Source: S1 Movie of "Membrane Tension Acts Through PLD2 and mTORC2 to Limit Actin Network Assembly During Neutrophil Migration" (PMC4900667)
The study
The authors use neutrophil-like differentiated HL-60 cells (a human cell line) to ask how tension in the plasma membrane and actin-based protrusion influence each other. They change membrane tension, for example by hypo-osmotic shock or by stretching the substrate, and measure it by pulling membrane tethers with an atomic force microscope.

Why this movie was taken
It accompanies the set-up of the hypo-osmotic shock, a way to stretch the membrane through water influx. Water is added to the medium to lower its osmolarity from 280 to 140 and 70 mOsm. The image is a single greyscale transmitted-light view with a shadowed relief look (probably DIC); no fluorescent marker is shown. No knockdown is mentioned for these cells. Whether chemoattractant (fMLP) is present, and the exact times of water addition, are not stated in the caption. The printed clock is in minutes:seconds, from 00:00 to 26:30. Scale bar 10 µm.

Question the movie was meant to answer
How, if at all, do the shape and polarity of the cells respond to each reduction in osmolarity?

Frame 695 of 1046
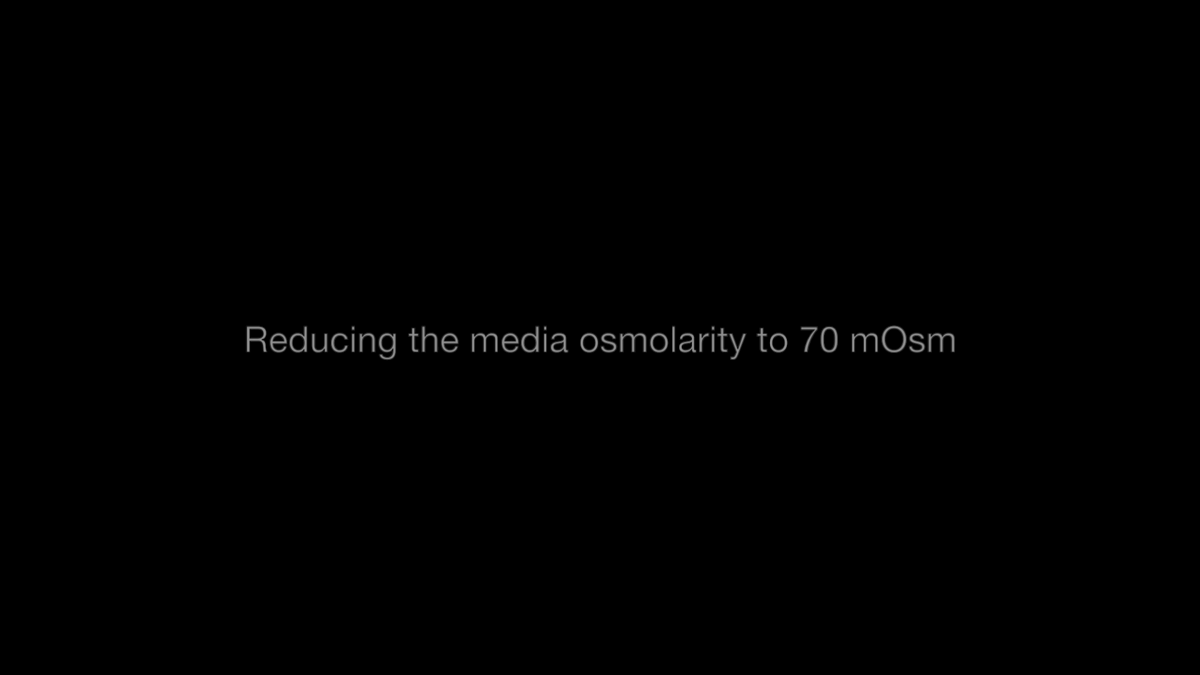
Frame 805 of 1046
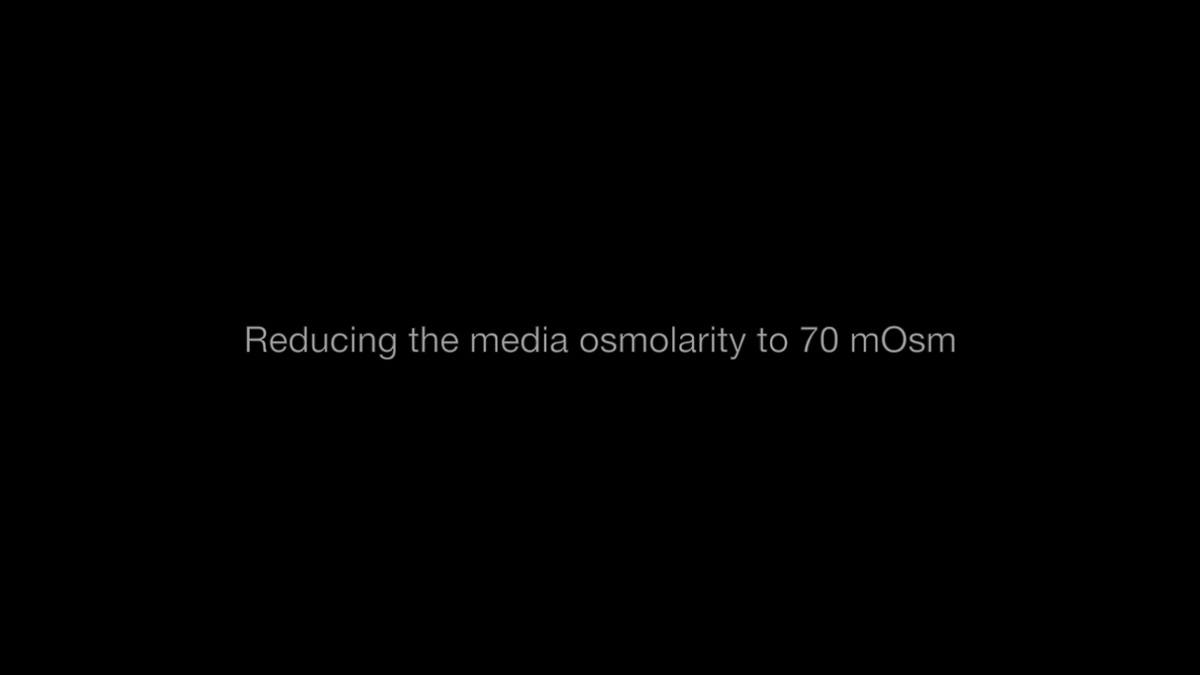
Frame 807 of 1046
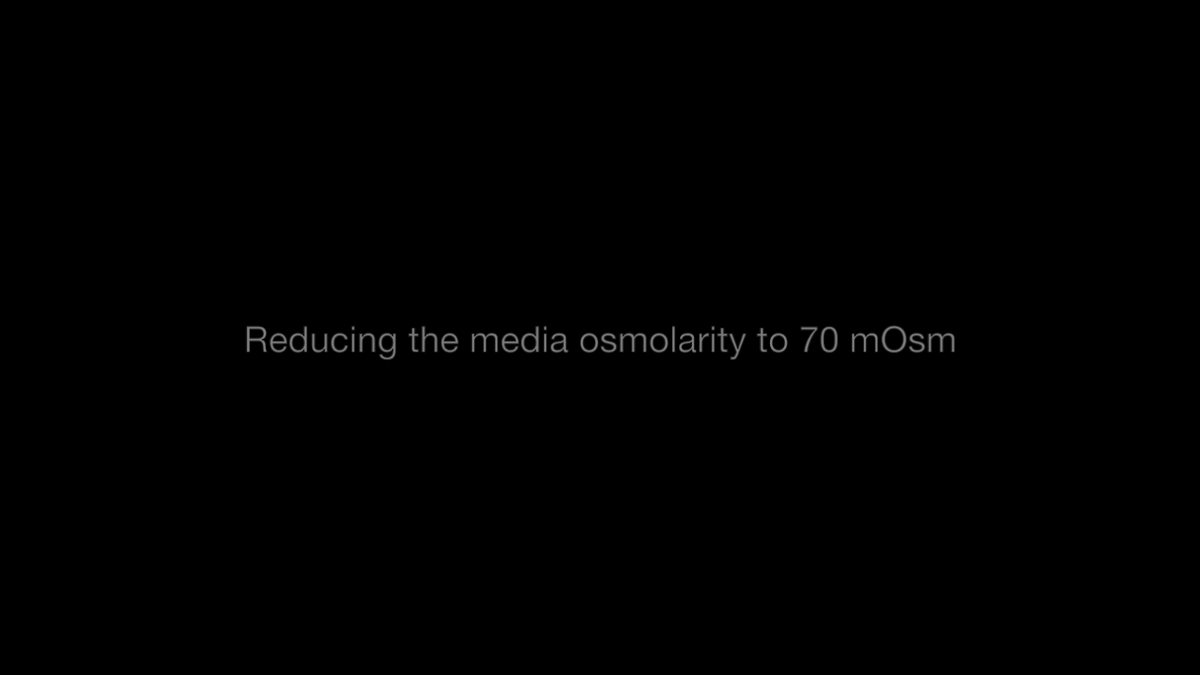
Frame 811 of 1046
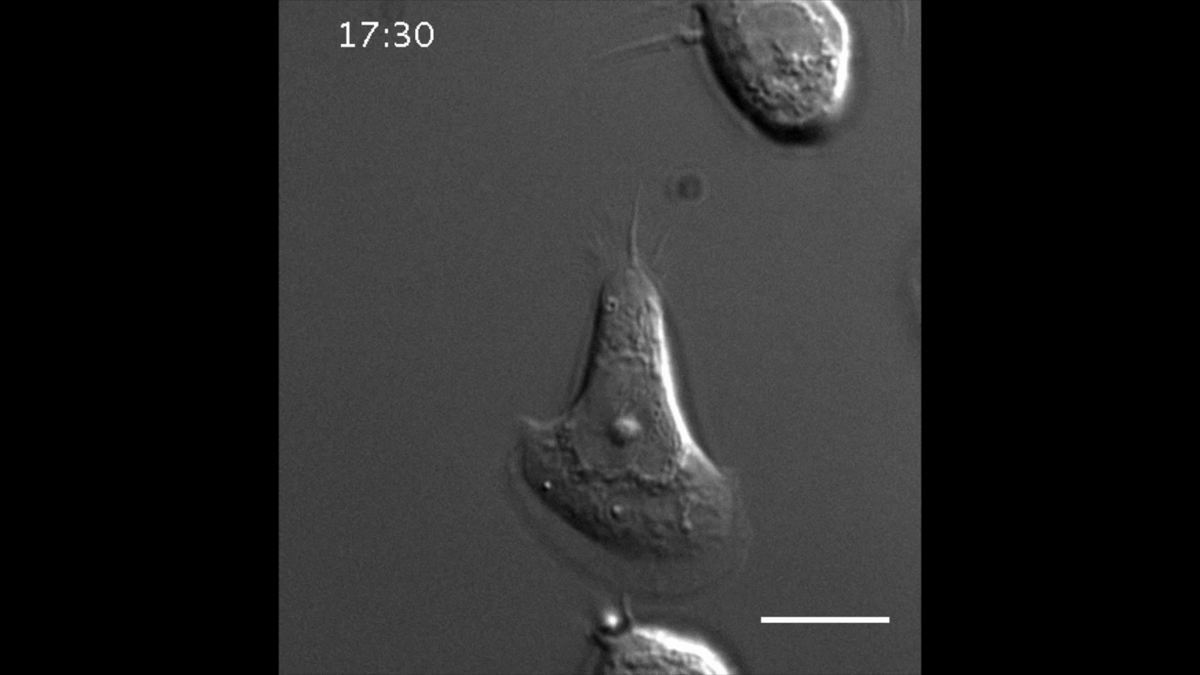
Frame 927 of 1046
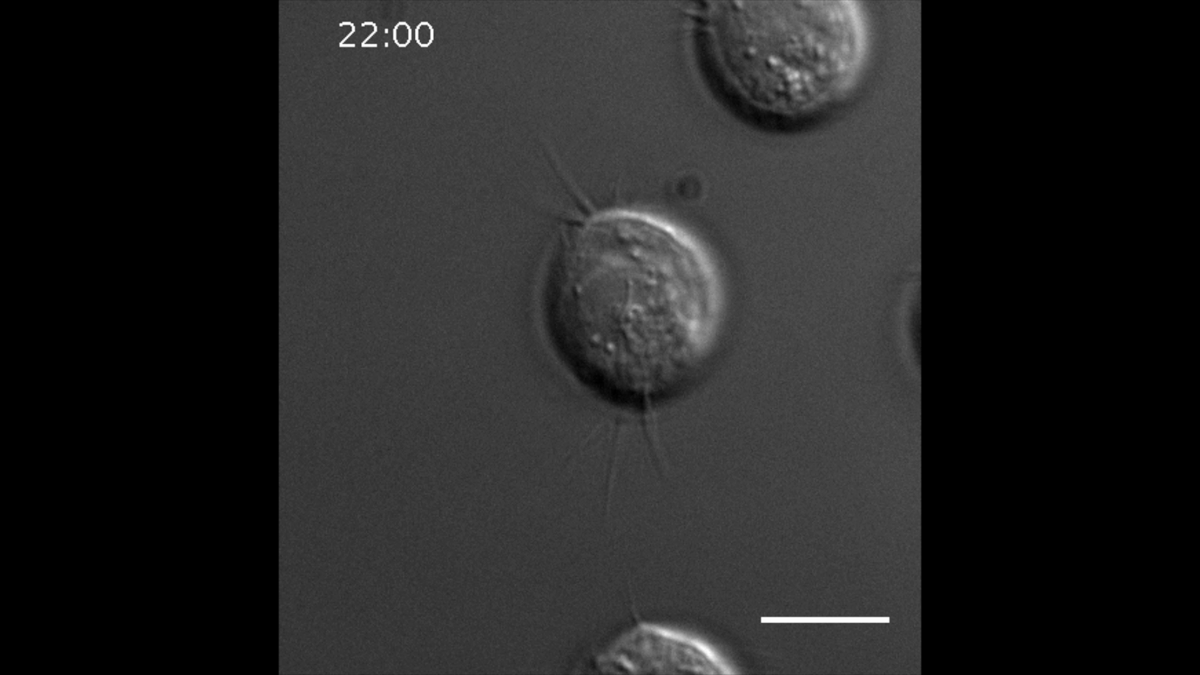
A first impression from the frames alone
At 70 mOsm the cell appears to begin a reversal that fails as a protrusion. Seen: the rear is a narrow tip with fine fibres at 18:10 (830). By 19:20 it is a wide, clear, fringed sector while the opposite front has been lost (857). By 20:20 it has been drawn in and the cell is nearly round (883). At 280 and 140 mOsm the old rear became a full front after front loss (252, 462, 661). Inference: the polarity switch may still operate at 70 mOsm, with the block lying later, at sustained actin growth, adhesion or membrane supply. That would differ from polarity signalling being switched off. Alternative: the rear merely widens passively as the cell swells between its fibres.

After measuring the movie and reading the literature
Swelling cell briefly refills its old tail
In one crawling immune-like cell that lost its front in strongly diluted medium, the narrow tail widened and refilled ground the cell had just left, and the cell then rounded up there without a new front; the movie cannot tell a failed turn-around from cell contents simply moving back.

The deciding tests are missing: no marker of Rac, WAVE or actin was imaged at the tail, actin assembly was not blocked, and the event was seen once, in the only tail that can be followed at 70 mOsm (1 of 1). The cause is therefore untested.

What is seen is real. Until 18:20 the tail shortens, leaving a fan of fine fibres. Its edge then turns round and advances about 6.4 um in a minute, while the neck widens from 3.5 to 8.7 um between 18:10 and 19:20. By eye a faint flat sheet comes first, then granular cytoplasm behind a nearly straight edge. The old front shrinks over the same minute.

One part of the first report is wrong. The lobe is not drawn back in. Its edge holds for about 50 s by one measure and creeps outward by another, while the opposite end moves up to it. The cell rounds at the tail end, finally reaching slightly past the visible fibre tips.

The useful comparison is one measured reversal by the same cell at 140 mOsm. It too starts with a sheet between tail fibres and then cytoplasm, but a lamellipodium follows and passes the fibre tips. Its speed, about 8 um/min, matches the 70 mOsm advance. The flat start, the matching speed and an early rise in fan texture all favour an aborted reversal (30%). Overlap with front collapse, re-entry into ground just vacated, the later shift of the body and the absence of a lamellipodium fit simple return of cell contents to a still-anchored tail, which I slightly prefer (55%). The two are not separated here, and they could both contribute.

The event is also confounded. The front reaches the lower cell just before collapsing. The upper cell loses its ruffle and rounds without a similar lobe, but it is only partly in view. Movies S2-S4 show no shock in the frames viewed.

The source paper reports loss of polarity at 70 mOsm. Figs 1, 4 and S4 were opened: Hem1-GFP leaves the front within tens of seconds, but the series ends at 30 s. Other figures, including the model comparison in Fig 5, and the supplements stayed unopened. The nearest paper opened, on HL-60 reversals, shows movement flipping before Cdc42 polarity, so shape cannot reveal signalling. What remains new is small: one tail that refills during depolarization.

Next: whole-cell Hem1 or Rac imaging for two to three minutes after the step, in isolated cells, with and without an actin assembly inhibitor.

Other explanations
1. Active but abortive reversal (first reader's reading), about 30%. For: 1 measured comparison, the 140 mOsm reversal at 15:10-16:20: sheet between tail fibres (631-635), cytoplasm follows (639-643), lamellipodium passes the tips (649-657); edge 298 (635), 343, 365 (653), 434 (661), 511 (687). A second 140 mOsm turn (439-459) also starts with a sheet among fibres by eye; a third (571-583) was cropped and not assessable. Against: the early steps may be passive too, and no marker is shown.

2. Contact with the lower cell as main cause, about 10%. For: the front reaches that cell at about 17:50-18:10, just before collapse; shock and contact are confounded in the only event. Against: lasting rounding, and ruffle loss in the upper cell, not visibly in contact.

3. Optical artefact, about 5%. Background shifts after the caption (72.4 -> 69.3, frames 811-815) and focus may change, but this would hardly move an edge 6 um over several images.

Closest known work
Nearest opened: PMC8595366, optogenetic HL-60 reversal is multi-step and movement flips before Cdc42 polarity. Same: the rear can change behaviour in stages, and shape does not report signalling. Differs: channels, light, completed reversals, no osmotic shock. What is left as new: one tail that refills during 70 mOsm depolarization, without a front.

Others opened (passages):
- PMC4900667 (source): same movie, loss of polarity only.
- PMC6805013: wild-type cells still polarize in 0.5x medium; volume rises nearly 2-fold (a measured condition there); membrane reservoirs discussed. Not 70 mOsm; no tail refilling found.
- PMC8257581: cells re-use their footprints; other cells, hours, no shock.
- PMC11219036: mild swelling speeds neutrophils.

Not opened, abstract openings only: PMC4167701 (lamellipodia and filopodia shafts), PMC3914813 (transient lamellipodia), PMC10553818.

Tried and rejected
- Whole-cell outline, area and centroid failed: masks include background, halo, fibres and the lower cell. Not used, so swelling and volume are unmeasured.
- Flank apex misfires (845, 887, 909-917), and neck widths return some zeros; used only where pictures agree. Widths before frame 811 look inflated by the brighter, noisier background and are not used.
- Fan texture as a test for sheet growth: 4.1 (811) -> 1.65 (831) -> 2.31 (841) -> 4.5 (857). The early rise leans toward a sheet but cannot separate it from fibres or focus.
- 'Far edge stays fixed' is narrowed: flank apex says so for 50 s, texture edge creeps outward.
- 'Drawn back in' is rejected by every usable edge measure.

